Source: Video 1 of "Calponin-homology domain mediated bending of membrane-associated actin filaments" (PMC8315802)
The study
The authors reconstitute actin on supported lipid bilayers with purified proteins, without cells, to examine how an N-terminal fragment of the fission yeast IQGAP protein Rng2 interacts with actin filaments when it is anchored to a membrane. The fragment, His6-Rng2(1-189), contains the actin-binding calponin-homology domain and is held on the bilayer by its histidine tag through nickel-chelating lipids, so it can move within the membrane plane.

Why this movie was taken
It is part of the basic description of the assay. Already polymerised rabbit muscle actin filaments, labelled with Alexa488 (shown in grey-white), bind to the bilayer carrying the unlabelled Rng2 fragment. In the typical protocol actin is at 100 nM and the fragment at 10 nM. TIRF microscopy shows fluorescence only close to the bilayer. Single panel; the printed clock runs from 0 to 99 sec. Scale bar 5 µm. No myosin or other actin-binding protein is mentioned for this movie.

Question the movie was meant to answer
How do actin filaments arrive on a membrane carrying this fragment, and what shapes and arrangement do they take over time?

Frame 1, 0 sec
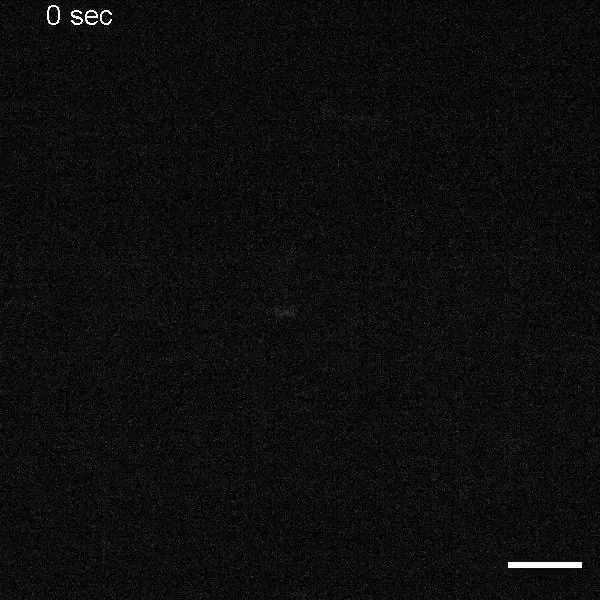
In this purified system, a fluid lipid bilayer carries the actin-binding end of Rng2, and preformed actin filaments are delivered to it from solution. In fission yeast, Rng2 helps assemble the cytokinetic ring, where actin must be held near the plasma membrane and arranged around the cell. Here, the histidine tag holds each fragment on nickel-chelating lipids, so it can drift in the plane while its calponin-homology domain grips a filament's side. Many such weak, mobile links along one filament should together keep it on the membrane. Bare actin is stiff, with a persistence length of about 10 µm in other work, so filaments a few micrometres long should land nearly straight, and strong curvature would suggest that the tether shapes them. With no motor listed, bending would have to come from binding, thermal motion or landing.

At 0 sec the membrane is almost free of actin. Only one short patch near the centre and a fainter elongated streak above it rise over the noise, probably the first filaments touching down or hovering close by. Filaments deeper in solution escape TIRF, so darkness means that little actin is bound, not that none is present. The unlabelled Rng2 fragment cannot be seen, so its density and spread have to be inferred.

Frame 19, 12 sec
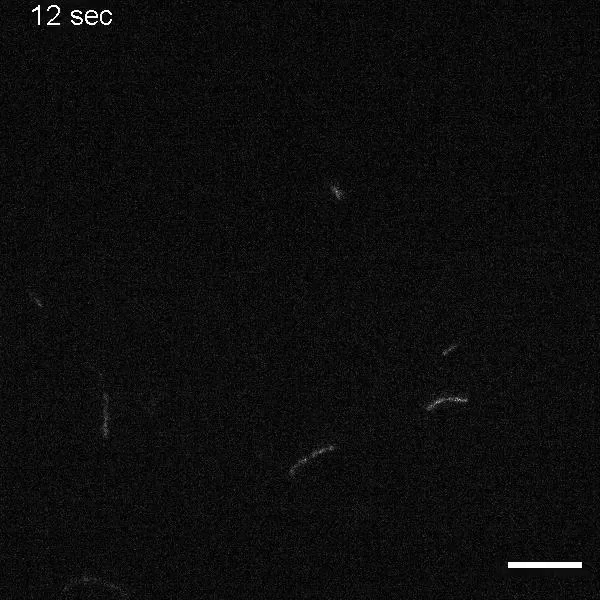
Actin filaments are starting to stay on the Rng2 membrane rather than just visiting it. The two signals at 0 sec are gone within a second. Several other short signals come and go, each in a new place, over the next 3 sec, and then the membrane is almost dark until about 8 sec. These were probably filaments hovering in the TIRF field or making brief contacts with too few links to hold. By 10 sec a bent filament about 3 µm long has landed, and it keeps its place and shape through 12 sec, as expected if many fragments grip its side.

Another filament shows only a short upright segment at 10 sec, has swung to a different angle by 11 sec and is about 3.5 µm long at 12 sec. It probably touched with a small part, pivoted there and then laid the rest down, as polymerisation at 100 nM actin would be far too slow.

Several filaments already curve on or soon after arrival. Thermal bending could explain the gentle ones; the fainter, wider arc, with a radius near 3 µm, bends more than usual for bare actin. Early shaping by Rng2 is plausible but unproven, since few filaments have bound and none overlap.

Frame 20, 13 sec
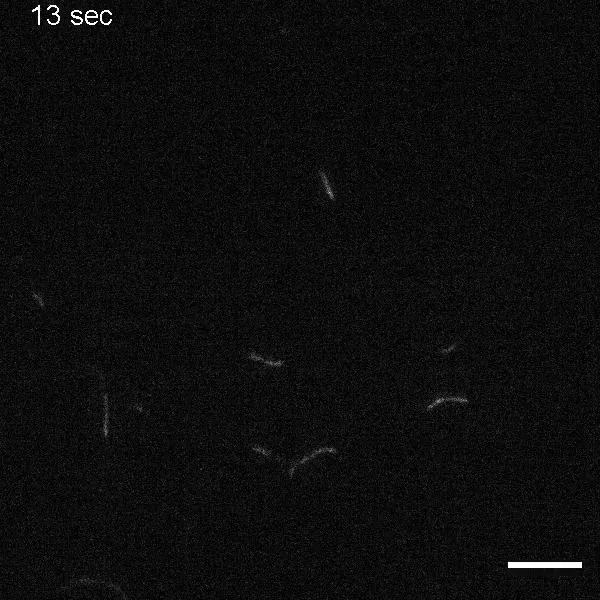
Actin filaments keep landing on the Rng2 membrane, and those already bound are held more firmly than the newcomers. A gently bent filament about 2.4 µm long now lies on membrane that was bare a second earlier, so it probably came down from solution within that interval. The uppermost filament has gone from a blurred patch of about 1 µm to a sharp, straight rod of about 2 µm, shifting slightly as it did so. This fits one end touching first and the rest zipping down as more fragments engage.

The right-hand bent filament and the upright one on the left barely move, as expected of multiple links. The lower central filament keeps one end in place while its other end bends over, deepening its arc, so attachment still allows bending. Tether-driven shaping or a thermally moving free end could both explain that. A short filament has appeared beside it, its faint end reaching toward the fixed end, but contact is not clear.

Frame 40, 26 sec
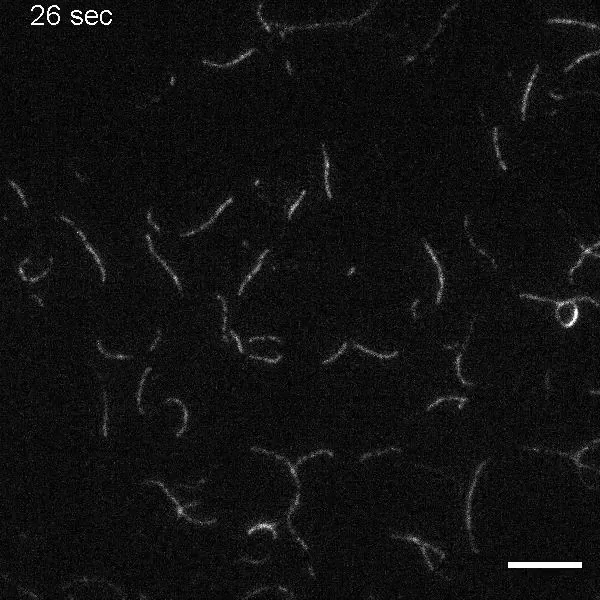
Actin is now accumulating fast on the Rng2 membrane, from a handful of filaments to several dozen, and some curl up as they bind, far beyond what bare actin normally shows. Those already bound mostly stay put: the upright one on the left remains straight, while the uppermost rod reached about 3.7 µm by 15 sec with its lower end fixed, supporting zipping down.

The clearest curling is near the right edge. A filament absent at 21 sec shows a short piece at 22, a broad arc at 23 and a hook at 24, as its advancing end sweeps round, and by 25 sec it has closed into a ring about 1.5 µm across. The first-landed part stays behind as a tail. A far-left filament does the same less completely, from a nearly straight segment at 20 sec to an open hook by 22 to 23. Bending bare actin into the full circle would cost roughly 40 kT, so chance thermal bending is unlikely; with no motor listed, many Rng2 bonds probably pay as they form along the filament. One side of the ring is brightest, suggesting that the end overlaps actin already laid down. Older filaments keep their shapes, so curvature seems set mainly during attachment.

The two lower central filaments met by 15 sec, and their junction later gained a long wavy tail, probably another filament landing rather than branching.

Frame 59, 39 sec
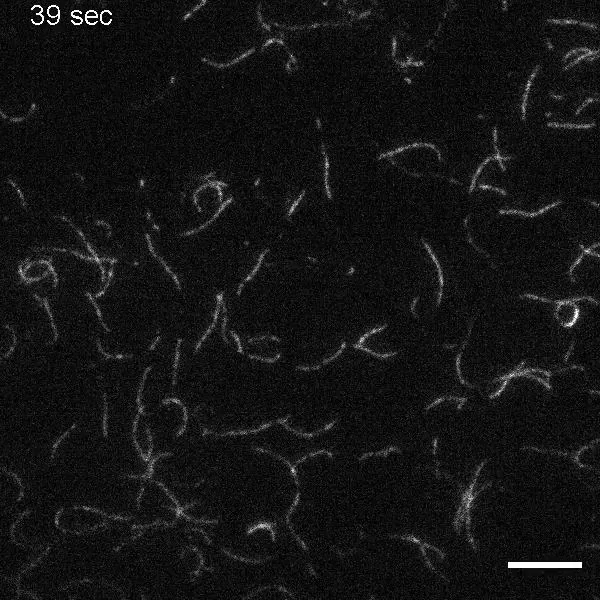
The Rng2 membrane keeps gathering actin, and filaments now increasingly land on or beside others, so pairs, crossings and small bundles join the isolated arcs. The long arc at lower right gains a partner alongside it by 32 sec and has become a narrow sheaf by 39 sec. Overlap may be chance as coverage rises; alternatively, bound filaments may collect mobile Rng2 and make nearby landings more secure.

One filament on the right grows from a segment of about 2 µm at 35 sec to about 4.5 µm at 36 sec, again fitting zipping down rather than polymerisation.

Tight bending recurs: a ring about 2 µm across appears by 35 sec where only a short piece lay, and the open hook at far left becomes ring-like as actin is added. The earlier 1.5 µm ring, like most older arcs and rods, hardly changes over 13 sec. This strengthens the idea that curvature is set during attachment and then held by many Rng2 bonds, not by sustained pulling.

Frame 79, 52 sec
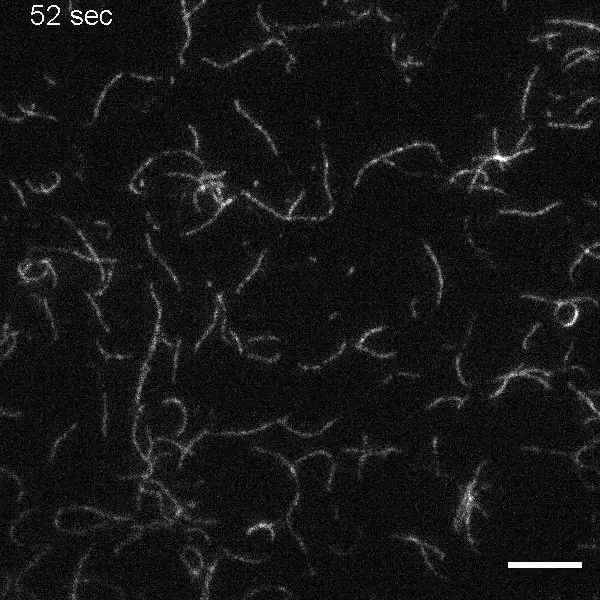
The Rng2 membrane is still far from saturated with actin, and landings now link neighbouring filaments into chains and tangles. The ring that formed near 35 sec is unchanged until 47 sec. From 48 sec a broad arc with a curled end and other actin land across it, turning it into a knot by 50. The upper-right group likewise gains a bright core with radiating arms by 41 sec. These sudden gains suggest new actin arriving, perhaps already entangled, rather than bound filaments being drawn together; Rng2 crosslinking remains possible.

Below the central upright rod, a segment of about 3.5 µm appears by 47 sec and about as much again by 48, again fitting stepwise laying down, though a second filament could contribute.

On the left another filament is curling as it binds: a short faint piece at 48 sec, a broad arc with a radius near 1.1 µm at 49, and by 52 sec a hook whose free end has turned back toward its base. Another newcomer stays nearly straight, so bending is common but not uniform. The 1.5 µm ring has now lasted 26 sec, supporting stable holding by many bonds.

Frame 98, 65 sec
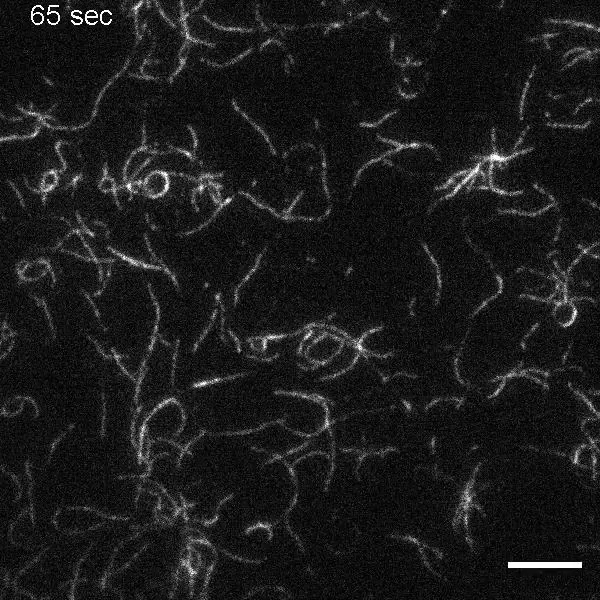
Some actin is being wound into rings on the Rng2 membrane, at very different speeds. The hook on the left keeps its base in place while its free end curls inward, and by about 59 sec it has closed into a ring only about 1 µm across. Its actin signal roughly doubles between 50 and 60 sec, so it probably tightened while more of the same filament, or a second one, was laid down. Curvature can therefore go on developing for about 10 sec after first contact.

The other ring is fast. The broad arc's curled end gains a curved extension at 59 to 60 sec, and by 61 sec a closed ring about 1.6 µm across lies there. It outshines the arc, suggesting overlapping filaments or more than one turn, and it holds its shape to 65 sec. Near the centre, curved actin at 59 sec becomes nested loops by 61 sec, then stays nearly fixed.

Not all new actin curves: a bright streak landing by 59 sec stays straight, and thick, nearly straight actin arrives by 65 sec. These may be bundles, which resist bending more than single filaments. The upper-right cluster gains several near-parallel arms between 63 and 65 sec, so some actin probably arrives already associated, although Rng2 crosslinking at the membrane remains possible. The original 1.5 µm ring persists after 39 sec, despite new filaments landing against it.

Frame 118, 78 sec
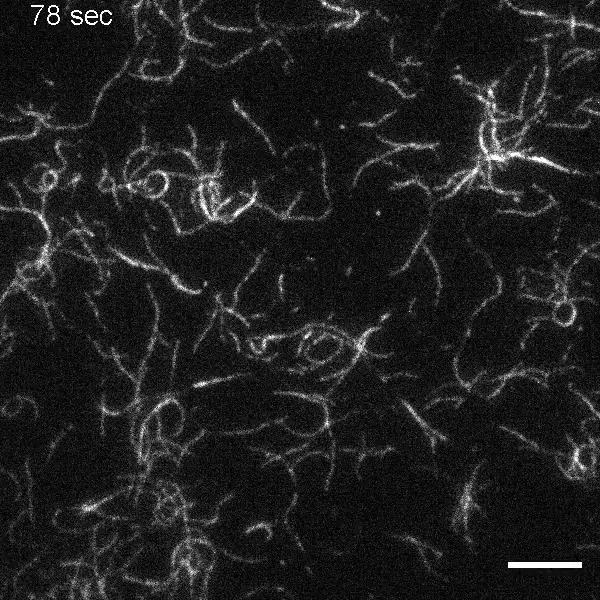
Entangled actin seems to be settling onto the Rng2 membrane in stages, so the upper-right cluster spreads arm by arm. A bright, tapering arm about 5 µm long appears between 67 and 69 sec and reaches about 6 µm by 71 sec. Two bright arms that had appeared as stubs become bowed by 71 sec, and more actin joins above them by 78 sec. The core stays put, fitting loose arms laying down from an anchored tangle better than contraction. This qualifies the previous note, because bright actin, probably small bundles, can also bend, perhaps where its filaments are only loosely linked.

Elsewhere, a long filament curves down to the far-left ring by 71 sec, and bright loops build up beside the broad arc by 76 sec. The original ring has lasted 52 sec. The newer 1.6 µm ring keeps its size and place and loses only about a tenth of its signal, and the nested loops do not measurably dim, so there is little sign of bleaching or of filaments coming off.

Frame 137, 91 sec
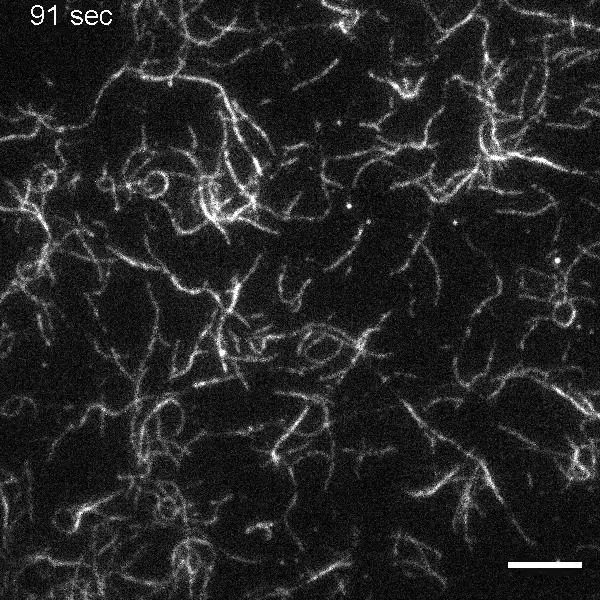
The Rng2 membrane is now gathering actin as long, wavy strands that join separate tangles into a loose network. A strand more than 10 µm long lands in pieces: its downward arm appears first, by 85 sec, beside an older straight filament, and over the next 2 sec it lengthens to the bright loops beside the broad arc, while the other part binds round a bend about 2 µm in radius and back to the upper-left chain. It was probably a long filament or small bundle first caught near its middle and pressed down in both directions as successive Rng2 bonds formed. The older straight filament stays in place as its outer neighbour, so landing fits better than contraction.

Zipping down recurs at lower right, where a short rod gains about 5 µm by 84 sec and several more by 87, although end-on landings could contribute. Near the centre, a short upright piece grows into a J by 79 sec and a tight U by 82; it may be one filament bent as it attaches or two meeting.

The original ring has lasted 65 sec and the 1.6 µm ring about 30, while clear new closed rings are not obvious. Ring formation may therefore be favoured where free ends have uncrowded membrane.

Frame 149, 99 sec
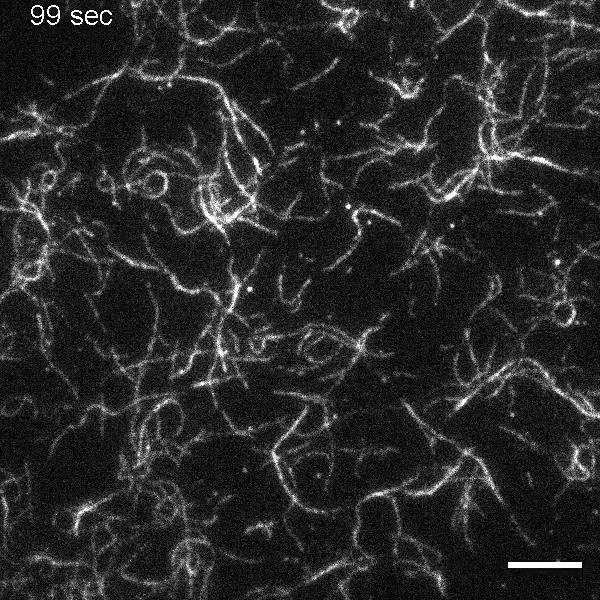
Actin is still loading onto the Rng2 membrane at the end of the movie, and the curved network spreads by laying down more length rather than by contracting. The clearest case is at lower centre, where a rod that had ended in a bright tip gains a bowed extension of about 7 µm, fainter in its outer part, between 96 and 97 sec. The tip was probably a bunched or unattached end, later held down as Rng2 bonds formed along it. At lower right, curved arms several micrometres long appear by 92 sec.

Thick, fairly straight actin settles along an older arc by 95 sec, so bundles still join the membrane without curling. Tight bends also continue: a hook caps the central arc by 95 sec, although two filaments could be meeting there.

The original ring has now lasted 73 sec and the 1.6 µm ring 38, supporting stable holding of curvature. Attributing the curvature to Rng2 specifically would need a comparison with another membrane tether.

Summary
In this purified system, Rng2's actin-binding fragment is held on a fluid bilayer by its histidine tag. Many individually weak, mobile links probably combine to keep each preformed filament down. At 0 sec almost no actin is bound, and the first contacts last about a second. By 10–13 sec several filaments 2–4 µm long stay in place, some already curved. Several lengthen within 1–2 sec, too fast for polymerisation at 100 nM actin, so they probably zip down from an attached part.

From about 14 sec actin accumulates quickly. Some filaments curl into hooks and rings as they bind: one about 1.5 µm across closes at 25 sec within 3–4 sec of landing, one about 2 µm appears by 35 sec, and one about 1.6 µm by 61 sec on the end of a broad arc. Another curls more slowly, from first contact at 48 sec to a 1 µm ring at about 59. From about 39 sec new actin increasingly lands on or beside older actin, and by 78–99 sec long wavy strands and small bundles join tangles into a loose network. Finished shapes mostly persist, so curvature seems to develop during attachment, over seconds to about 10 sec, and is then held. Contraction of the network is not evident, and loading continues at 99 sec.

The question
The movie answers this partly. It shows arrival clearly: filaments appear from solution as whole pieces or lengthening segments, then stay (10–13, 35–36, 96–97 sec). It also shows the shapes: gentle arcs, hooks and closed rings beside straight rods (26, 52, 61 sec), and that rings form by an end sweeping round (22–25, 48–59 sec). The arrangement goes from isolated filaments (13 sec) through pairs and crossings (39–52 sec) to a curved, tangled network without obvious common alignment (78–99 sec). Tight rings are unlikely from thermal bending alone, and no motor is listed. However, the fragment is unlabelled and no other tether is compared, so the movie cannot show that Rng2 causes the bending, or how.

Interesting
1. Four closed or nearly closed rings are about 1–2 µm across. Bound Rng2 may impose a preferred curvature, though few rings were measured (moderate confidence). In other work, sparse binding of Rng2's actin-binding domain shortens the helical pitch of muscle actin (PMC9610768), so a twisted filament held flat might bend; this link is a guess. Measuring curvature and bending direction along single filaments with one end marked, across fragment densities and with a different actin-binding tether, would test it.

2. Bound actin hardly moves on a supposedly fluid membrane. The upright rod on the left keeps its place from 13 to 52 sec, and the first ring keeps its place and size from 26 to 99 sec, apart from a drift of about 0.2 µm shared by filaments across the field. Persistence is clear, but its cause is uncertain: many links could add drag, or some could be pinned through to the support. Photobleaching recovery of labelled lipid and fragment, and varying the nickel-lipid fraction, would separate these.

3. Small bundles and near-parallel arms form without an added crosslinker, some nearly straight and others bowed. Rng2 may link filaments: in other work the histidine-tagged domain bundles actin in solution, while the untagged domain does so very poorly (PMC9610768). Actin may also arrive already associated (low confidence in either). Two-colour filaments added in sequence, plus imaging of actin in solution without the fragment, would help.

